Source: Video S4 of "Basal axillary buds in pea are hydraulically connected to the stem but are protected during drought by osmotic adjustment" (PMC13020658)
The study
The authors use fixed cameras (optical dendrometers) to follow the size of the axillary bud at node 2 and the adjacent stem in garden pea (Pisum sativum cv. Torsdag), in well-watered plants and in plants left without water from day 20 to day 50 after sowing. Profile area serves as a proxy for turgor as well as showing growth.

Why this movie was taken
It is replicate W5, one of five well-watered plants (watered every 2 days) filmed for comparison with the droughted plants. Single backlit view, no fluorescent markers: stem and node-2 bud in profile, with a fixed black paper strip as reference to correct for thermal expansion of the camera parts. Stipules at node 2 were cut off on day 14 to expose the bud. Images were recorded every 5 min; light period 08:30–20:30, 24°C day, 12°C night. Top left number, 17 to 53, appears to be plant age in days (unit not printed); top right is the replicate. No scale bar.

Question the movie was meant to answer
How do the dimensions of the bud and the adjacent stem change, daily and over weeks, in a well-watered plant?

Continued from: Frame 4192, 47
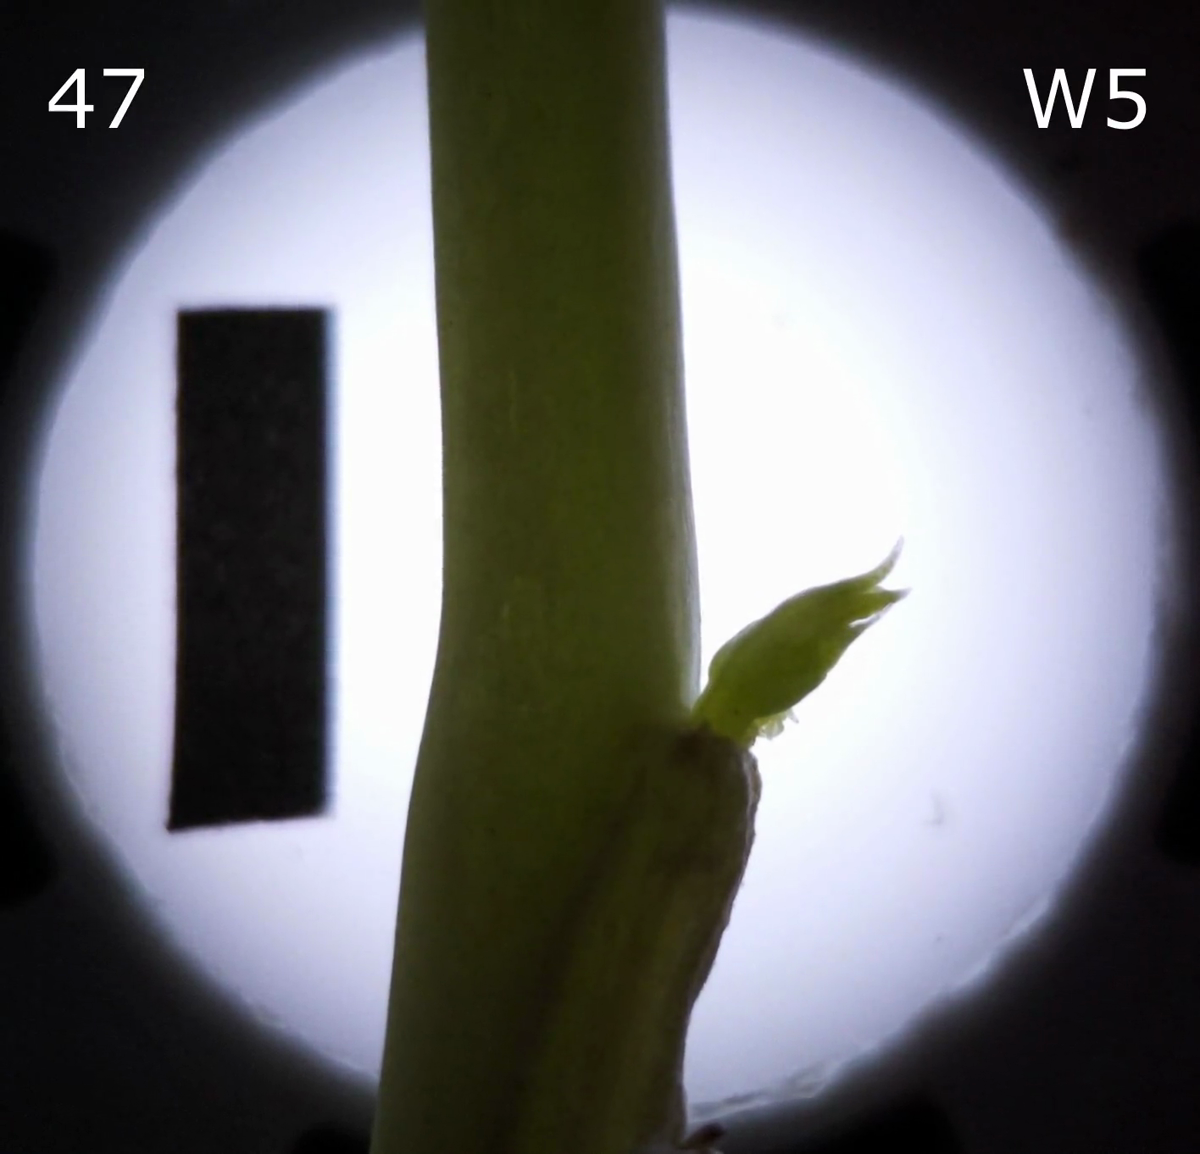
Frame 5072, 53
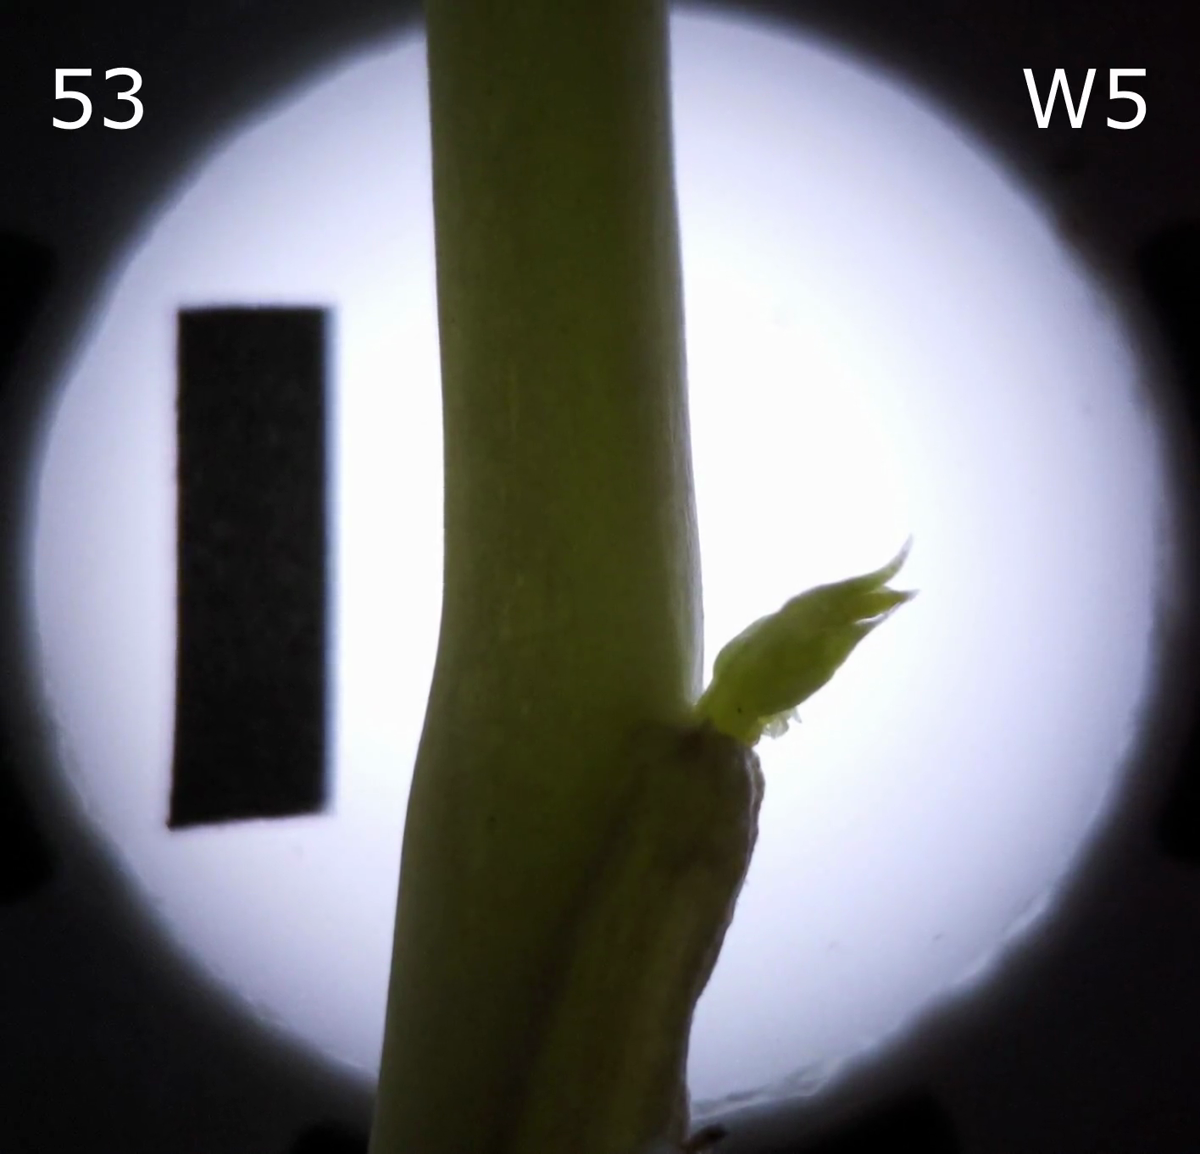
The bud has stayed almost paused for another six days, still short of outgrowth at day 53. Its tips lie about 3% of the stem's width further out, and movement of the bud base accounts for only about a quarter of that. The rest is a further tilt of 1–2° away from the stem and about 1.5% of lengthening, so expansion has become very slow without quite ceasing. Through the turn from day 52 to 53 the bud shows no clear swelling or shrinkage by eye.

The bud keeps the length it gained between days 36 and 45 and shows no wilting or emerging internode. That persistence strengthens the case for irreversible growth over stored water, and shows that the earlier growth did not lead directly to outgrowth even with regular watering. Continued restraint by the main shoot or limited sugar supply is plausible, but untested here.

The stem is at most about 1% wider, because its bud-side flank moved slightly more than the opposite one. Radial growth has nearly stopped, and water uptake still appears to match transpiration.

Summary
The node-2 bud is a compact miniature shoot on a stem that supplies its water and sugars. Its size reflects both reversible water content and irreversible, turgor-driven wall yielding. On day 17 the bud lengthened by about 4%, kept that gain, and then stayed dormant or nearly so until about day 37, growing paler meanwhile. Cells at the cut stipule base browned and shrank, finishing beside the bud by about day 23 and lower down by about day 30. The stem thickened slowly from about day 23 and faster from about day 38, and was 12–13% wider by day 45, probably through cell enlargement and added vascular tissue, neither of which is visible here. The bud lengthened gradually from days 37–38, grew fastest in the light period of day 42, turned deeper green, and almost stopped by the evening of day 43. By day 53 it was about 30% longer than at the start, still folded and with no emerging internode, and the stem was about 14% wider. Neither organ wilted. Continued restraint by the main shoot is the likely reason outgrowth did not follow, but the movie does not test it.

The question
Over weeks the answer is clear: the stem thickens (days 23 to 45) and then nearly plateaus, while the bud enlarges briefly on day 17, rests until about day 37, grows until day 43 and then nearly pauses. Daily changes are too small to read by eye but appear when many days are averaged. The bud's profile is about 1% smaller in mid-light than late at night, consistent with daytime water loss and night refilling. Stem width swings by only about 0.25% and is greatest around lights-off, partly because the stem grows mainly in the light. The reference strip's apparent width swings by about 0.6%, more than the stem's, so correcting for it reverses the sign of the stem's swing. The stem's daily water signal therefore remains uncertain in this plant. In the droughted replicate D1, stem width is lowest in the light and its swing grows from about 0.4% to 1.5% as drought proceeds.

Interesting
First, bud growth and stem thickening speed up together around day 38 and slow together around days 43–45. A shared change in sugar supply, such as demand from flowers or pods, is one guess; growing flowers and fruits can inhibit buds in other plants (PMC10400159). Confidence is moderate for the timing, which comes from one plant, and low for the cause. Removing flowers or pods, feeding sucrose to the bud and comparing the other replicates would test it. The bud of W4, equally watered, grew from day 17, and the bud of droughted D1 enlarged more than this one before day 40, so water supply alone does not set the timing.

Second, the bud grows mainly in the warm light period: on days 39, 40, 42 and 43 most lengthening falls between lights-on and lights-off. Warmth, light and sugar supply are all candidates. Confidence is fairly high for the pattern and low for the cause; separating the light and temperature cycles would test it. The bud also angles outward by about 10°, nearly all after day 36 as it enlarges. Unequal growth across its base or pressure from the thickening stem could cause this.

Third, not every abrupt shift of the stem flank is biological. Images labelled day 41 appear to repeat day 40, which explains the drop and catch-up there. The shifts on days 21 and 45 move the whole shoot, so handling or load changes are likelier than turgor, with moderate confidence. Logs of watering and handling, plus the original day-41 images, could decide.

